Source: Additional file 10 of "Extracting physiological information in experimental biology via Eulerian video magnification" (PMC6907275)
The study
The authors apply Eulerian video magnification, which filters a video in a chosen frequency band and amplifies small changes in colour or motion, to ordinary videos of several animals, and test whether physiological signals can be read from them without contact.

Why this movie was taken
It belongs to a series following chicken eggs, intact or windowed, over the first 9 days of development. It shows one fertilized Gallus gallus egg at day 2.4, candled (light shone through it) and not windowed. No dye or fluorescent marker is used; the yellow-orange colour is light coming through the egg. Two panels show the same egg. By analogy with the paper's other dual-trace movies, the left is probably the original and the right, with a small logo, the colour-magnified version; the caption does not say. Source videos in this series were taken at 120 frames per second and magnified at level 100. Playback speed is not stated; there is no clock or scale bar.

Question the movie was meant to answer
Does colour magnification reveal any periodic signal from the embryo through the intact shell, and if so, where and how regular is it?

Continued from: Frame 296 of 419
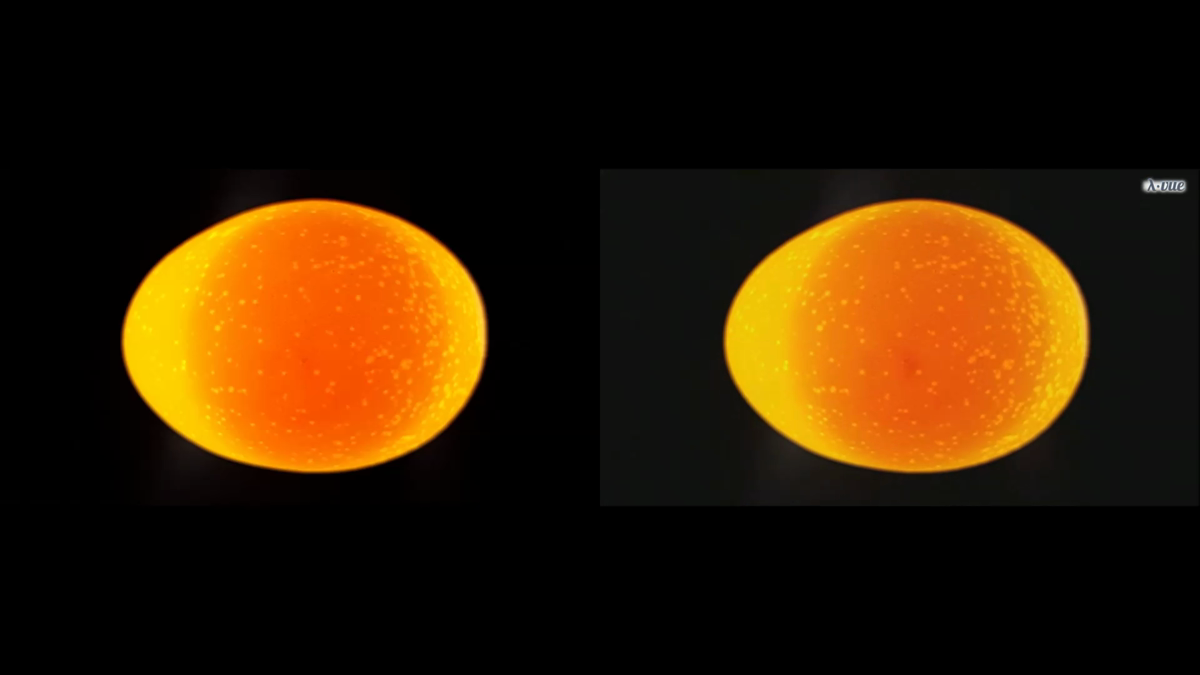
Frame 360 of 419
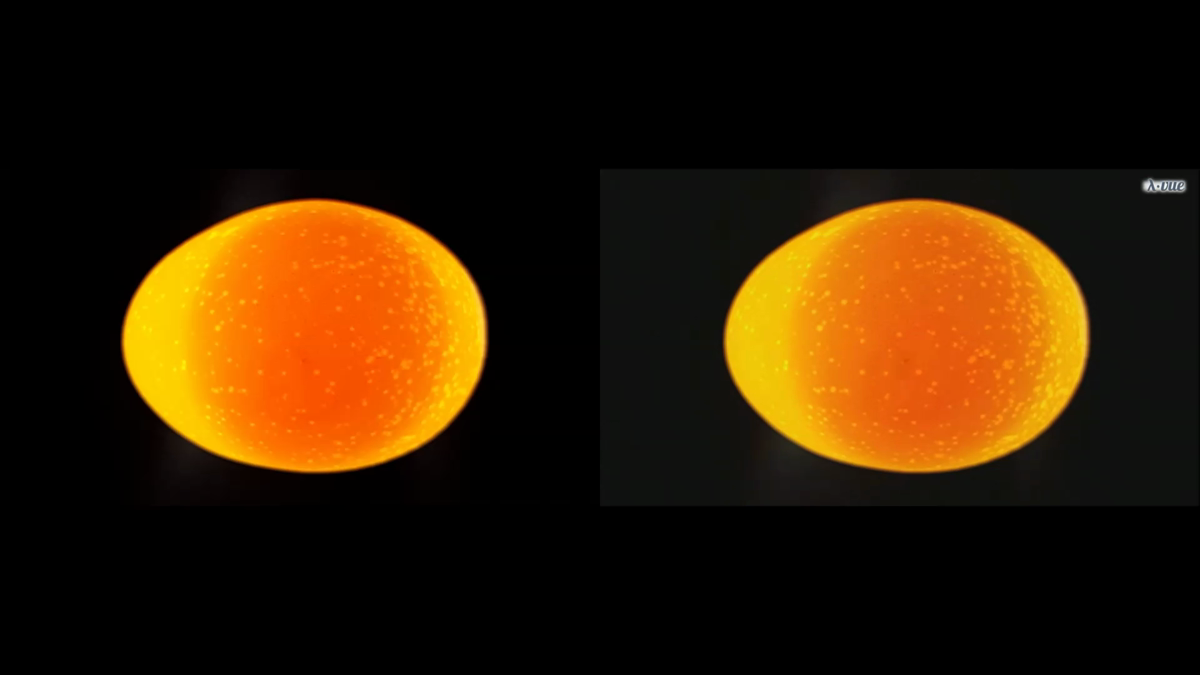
The embryo's heart is probably still beating at the same site and pace, with no lasting change in tissue or rhythm. In the magnified panel, the heart site almost matches the yolk at frame 348, is darkest around 351 to 352, fades by 354, is palest near 357 and regains a tiny dark trace at 360, as haemoglobin-rich blood filling and leaving a chamber would produce. Darkest phases near 294 and 352 are five beats apart, about 11.6 frames each, or 2.6 per second at an assumed 30.

The site is again brownish while darkening but reddest while fading, since red light dims and recovers about one frame before shorter wavelengths. Heart-wall movement might dim light at a different phase from blood absorption, but unequal amplification of brightness and colour is a simpler possibility. The shell specks hold still, and no blood wave is resolved in the area vasculosa.

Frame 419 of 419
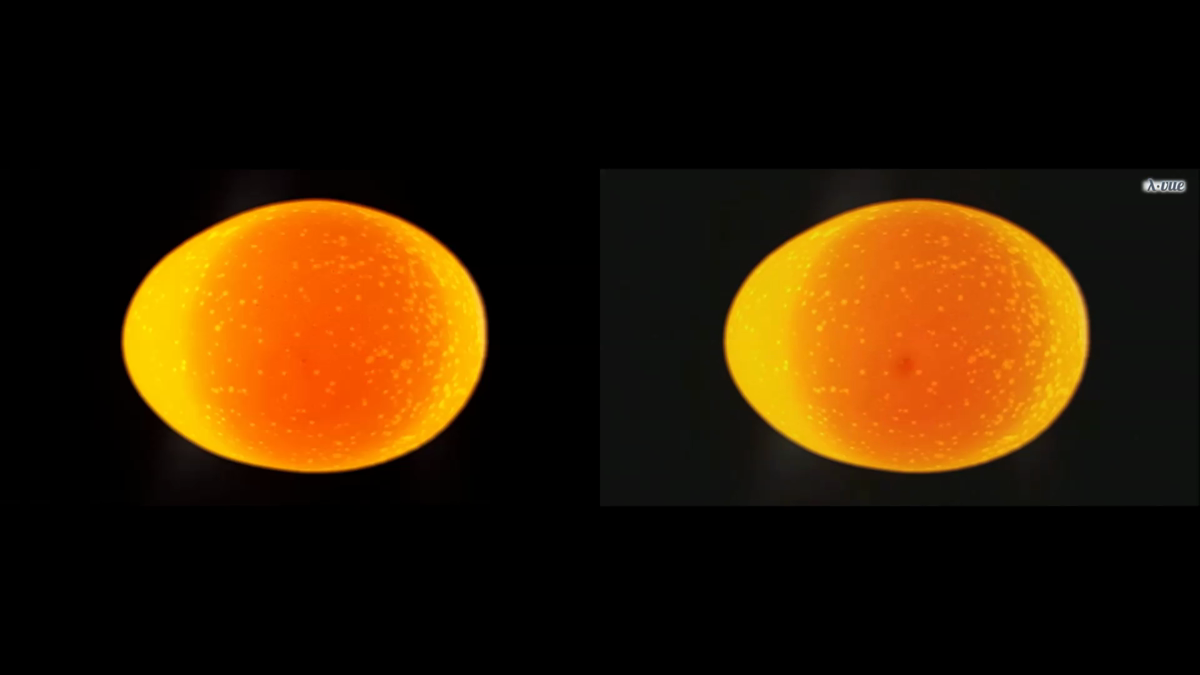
The embryo's heart is probably still beating at the same site and pace as the movie ends. In the magnified panel, the heart site darkens at frame 407, peaks near 409, shrinks at 411, is palest near 414 to 415, matches the yolk at 417 and is dark again by 419, as haemoglobin-rich blood leaving and refilling a chamber would produce. Darkest phases near 352 and 409 are five beats apart, about 11.5 frames each, or 2.6 per second at an assumed 30.

Fading and redarkening take similar times, and the brownish-to-red sequence recurs. The dark begins slightly toward the pointed end and lingers toward the blunt end, the order kept throughout the movie, with a delay of about 1.5 frames across the pulsing spot. This favours sequential filling and emptying of the looped heart.

Amplification thus reveals one strong, local, nearly regular pulse through intact shell. Beside the heart, a patch about a centimetre across varies weakly in the opposite phase, at under a tenth of the heart's swing. It may be blood shifted into the embryo's vessels, but a processing artefact is not excluded and no vessel is traced.

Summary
The day-2.4 chick embryo is probably beating steadily throughout. Other work describes a looped tubular heart at this age, pumping haemoglobin-filled primitive red cells through the vitelline vessels. As a chamber fills and empties, its absorption of candling light should rise and fall. In the magnified panel, one small site over the yolk shadow does this. Its pulse is absent for about ten frames, first darkens by frame 16, fades by 22, grows with every beat until about frame 121, then holds level to the end. This study's human and axolotl recordings show the same growth at the start, so it is probably the filter building up, not a strengthening heart.

From frame 109 to 409 the site passes through 26 counted cycles of 11.5 frames each, with single intervals of 11 to 12 frames. This is 2.6 beats per second, over about 14 seconds, if playback is 30 frames per second; the axolotl movie of this study fits that real-time speed. Other work gives about 2.5 per second slightly later, at HH18 (PMC3402486). Rate and site show no lasting change.

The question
Yes, with limits. Magnification reveals a repeating local signal through intact shell, at the probable heart. The pulsing spot is about 5% of the egg's length across, roughly 2.5 to 3 mm on a 5 to 6 cm egg and probably blurred by scattering. Frames 51 and 109 (dark), 103 and 288 (pale) show opposite phases, and 92 to 103 shows a full cycle. The unamplified panel shows no pulse there, and the egg and its shell specks do not move.

After frame 121 the pulse's strength stays nearly constant and its timing stays within about a fifth of a frame of a fixed rhythm, whereas filtered noise over much of the yolk wanders in both. Whole-picture encoder refreshes come every 30 frames and do not set the rhythm. The narrow filter still smooths over several beats, so true beat-to-beat variation and the shape of each beat cannot be read. The supplied kymograph crosses only the egg margin and background, so it cannot show the heartbeat. Without a non-beating control egg, cardiac origin remains probable.

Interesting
1. In every part of the movie, darkening and paling reach the pointed-end side of the spot before the blunt-end side, by about 1.5 frames (see 147, 215, 285). The ventricular tube is known to contract as a travelling wave (PMC6463132), so blood may pass sequentially through the looped heart. Confidence is moderate that the delay is real, but low about which chambers cause it. Windowing the same egg and imaging the heart at high speed, or by optical coherence tomography, would test this.

2. No vessel is traced, but a patch about a centimetre across beside the heart varies weakly in the opposite phase, at under a tenth of the heart's swing, and keeps that relation through the movie. Blood leaving the heart may be entering the embryo's vessels or the area vasculosa. Confidence is low, because spatial filtering could produce it. Power and phase maps from uncompressed video, compared with laser speckle flow imaging after windowing, could separate these.

3. Red light dims and recovers roughly one frame before shorter wavelengths at the heart site, so it looks brownish while darkening and redder while fading (349 to 354). Wall movement and blood absorption may peak at different phases. Confidence is low, because unequal colour amplification is simpler. Alternating narrowband green and near-infrared candling, without temporal filtering, would separate them.

